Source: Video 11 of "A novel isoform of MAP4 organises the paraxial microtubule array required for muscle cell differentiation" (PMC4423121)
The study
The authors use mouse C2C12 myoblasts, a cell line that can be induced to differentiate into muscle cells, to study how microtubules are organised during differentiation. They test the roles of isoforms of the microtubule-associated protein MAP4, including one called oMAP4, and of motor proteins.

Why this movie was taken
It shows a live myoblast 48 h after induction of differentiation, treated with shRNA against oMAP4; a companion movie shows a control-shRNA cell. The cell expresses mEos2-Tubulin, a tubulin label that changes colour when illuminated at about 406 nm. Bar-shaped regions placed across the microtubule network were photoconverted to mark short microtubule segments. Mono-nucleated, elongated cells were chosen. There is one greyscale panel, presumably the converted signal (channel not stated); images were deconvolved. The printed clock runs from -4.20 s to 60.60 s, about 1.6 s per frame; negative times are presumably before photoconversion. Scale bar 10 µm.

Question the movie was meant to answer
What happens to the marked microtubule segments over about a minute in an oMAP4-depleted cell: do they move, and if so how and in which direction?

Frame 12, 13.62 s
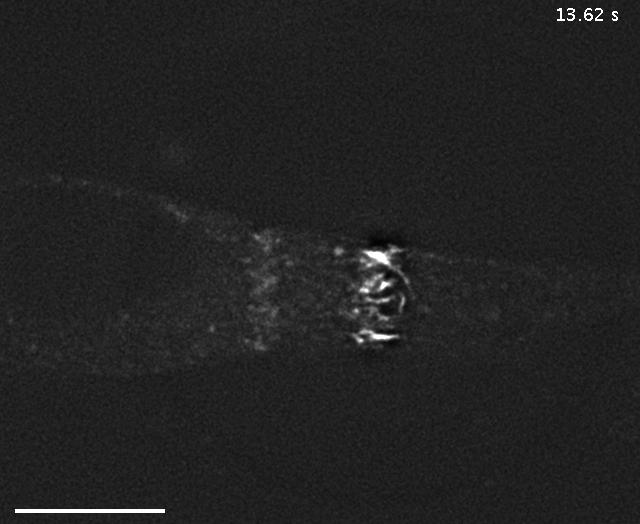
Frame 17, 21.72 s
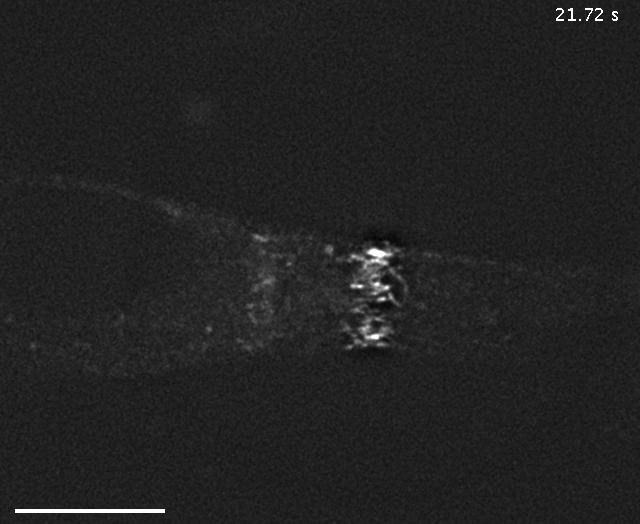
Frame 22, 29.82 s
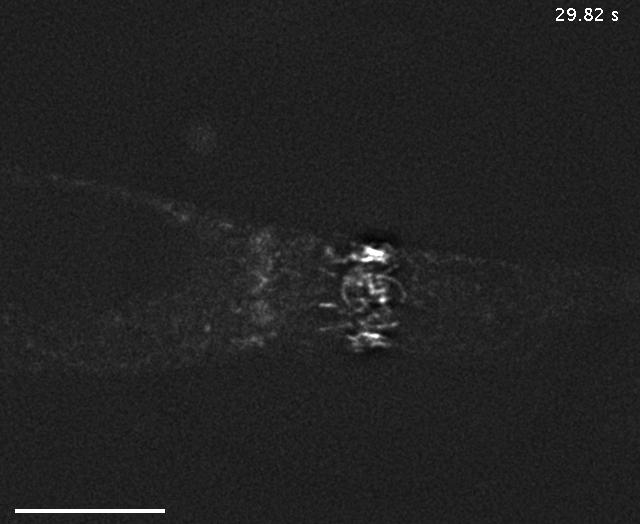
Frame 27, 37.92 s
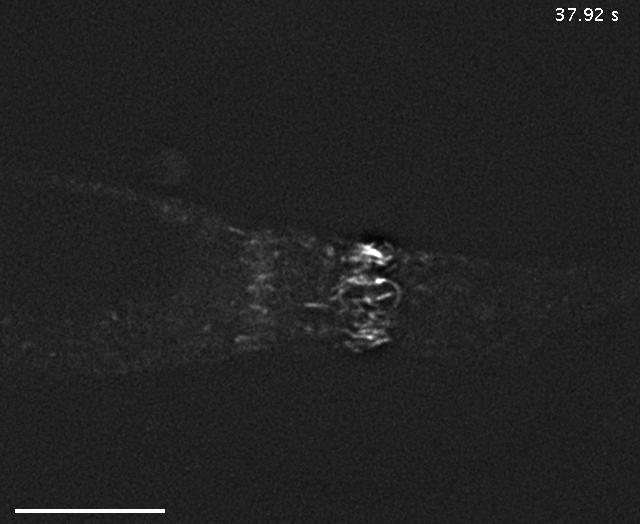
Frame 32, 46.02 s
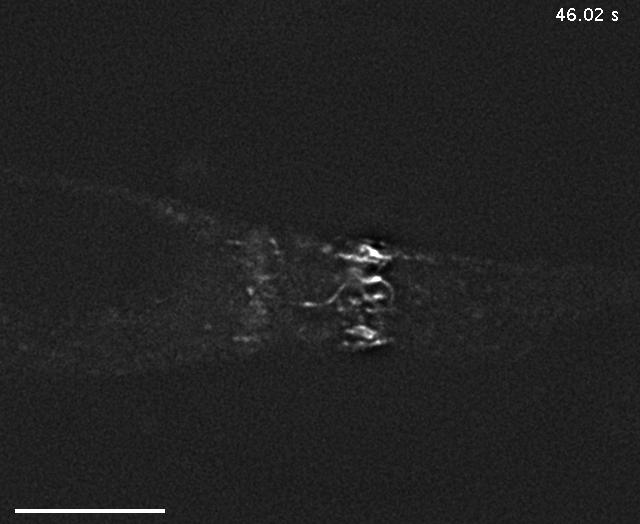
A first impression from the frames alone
Arcs bulge along the cell axis, so their chords lie across the array: hairpins or transverse microtubules, not simple paraxial buckles. Seen: the tipward arc bows toward the tip, and from about frame 18 an opposing curve bows toward the nucleus, together outlining an almost closed ring that is visible on and off for about 20 s. The ends of each arc are separated across the cell, not along it. Established: a paraxial filament compressed along its length bows sideways, with its chord along the axis. Inference: these may be filaments pushed end-on and folded into U-turns, or transverse filaments pulled at mid-length by axial motors. The earlier notes called this compression without explaining its direction. A U-turned microtubule would have reversed local polarity, which could seed antiparallel overlaps. Bar-shaped marking also favours filaments lying along the bar, so their number could be overestimated.

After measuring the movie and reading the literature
Sliding microtubules hook round into arcs
In one muscle precursor cell lacking oMAP4, marked stretches of microtubule leave the marked band and curve sideways, sometimes looking like a ring; the authors already report this as microtubule looping.

What could not be tested comes first: this movie has one plane and one colour, so filament identity at crossings, polarity and the motor responsible are all untested. My one numerical test for two filaments in the early arc was not specific.

What is seen, in one cell: curved microtubule pieces appear at the tipward edge of the bright bar from about 12 s, and later at the nucleusward edge. The tipward chord lies 60° or more from the approximate cell axis in 16 of 22 traced frames and 35-55° in 6; the nucleusward chord does so in 8 of 11. Three tipward traces jumped to another filament. The first reader's geometry is therefore mostly right, but not constant.

My reading is that these are hooks, not hairpins or pulled transverse filaments. An upper and a lower piece are each seen to emerge from the bar, and the paper's own figure puts two arrows on them at 15 s. In 8 later frames a hook trace joins a paraxial piece, and 7 of 8 beat all 33 shifted control traces. The ring would then be several hooks in projection (inference, about 65%). Against it, double peaks occur in all 23 frames, so they do not mark the early arc as special. Ring-like holes are also present in the control bar from the start, so ring appearance alone means little.

The best hairpin candidate is a U in frames 35-39, continuous in 5 of 5 frames against shifted controls. Its two arms existed beforehand, so meeting ends fit equally well. It is one event.

Clear hooks and a lasso occur in 1 of 5 other movies, the undifferentiated cell. The dynein-depleted undifferentiated movie showed none in the bars and frames checked. The shControl and 94 h movies are not clean negatives, which agrees with the paper's non-zero looping fraction in controls. An orientation score was higher in the control than here, so no excess of transverse signal is claimed. Shared drift of 0.6-0.8 µm is real but makes no curvature.

The source paper already reports looping in this cell, counts it over 15-23 cells, and finds less after dynein co-depletion. PMC4790857 and PMC12582565 describe related motor-linked bending and looping. A chord angle and an unresolved U remain; interest is low.

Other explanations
(1) One microtubule folded into a hairpin. For: a U with end direction 157-170° in 5 of 5 frames 35-39, each beating 33 of 33 shifted traces. Against: both paraxial arms are already there in frames 27-34, so ends meeting or crossing fits too. About 20% for frames 35-39, under 10% for the whole ring of frames 18-30.

(2) Transverse filaments pulled at mid-length. For: chord 60° or more in 16 of 22 tipward frames. Against: no long transverse filament is seen in frames 4-10 and hooks lead back to paraxial pieces in 8 frames. Not excluded, since an unmarked part would be invisible. About 15%.

(3) Buckle of a paraxial filament held at both ends. Against: mostly transverse chords. About 5-10%; the 6 frames at 35-55° do not exclude an oblique buckle.

(4) Deconvolution pattern. For: dark haloes beside bright filaments, and ring-like holes in the control bar from the first frame, so ring appearance alone is weak evidence. Against: these arcs form later, move, and lie outside the original bar edge. About 5% for the arcs, more for the apparent closure of the ring.

(5) Drift. Real (0.6-0.8 µm) but makes no curvature. Under 3% as the cause.

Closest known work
PMC4423121 (source, opened in passages): nearest. The same cell and events are called looping and counted. Left over: chord angles and an unresolved U in one cell.

PMC4790857 (opened in passages): in LLC-PK1 cells, bends form by transport of the contour toward transient pinning points, less with dynein inhibition; simulated bends near the plus end rotate the tip. Same: local motor-linked bending and tip turning. Differs: epithelial cells, bleach marks, no MAP4 depletion.

PMC12582565 (opened in passages): excess KIF5B-driven sliding in beta cells gives bending, looping and lost alignment. Differs: kinesin-1; the looping passage read uses fixed cells.

PMC12056559 (abstract only): simulated pinned gliding filaments bend and rotate; analogue only.

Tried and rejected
Double-peak count as proof of two filaments: not specific, positive in 23 of 23 frames. Its column window was moved with drift after frame 19 and may include the bar edge in late frames.

Orientation score: Video 11 rose from about 0.15 to 0.21 in frames 20-26 (and 0.23 at frame 36), but Video 10 was higher throughout (0.22-0.31), so it came out against any simple 'more transverse signal than control' claim and is not used.

Cell-axis measurement from margins was noisy; the image x-axis was used. Phase correlation gave up to 13 px, dominated by the bright band; centroids were used. First tracing script failed. One search was refused because the limit was reached.

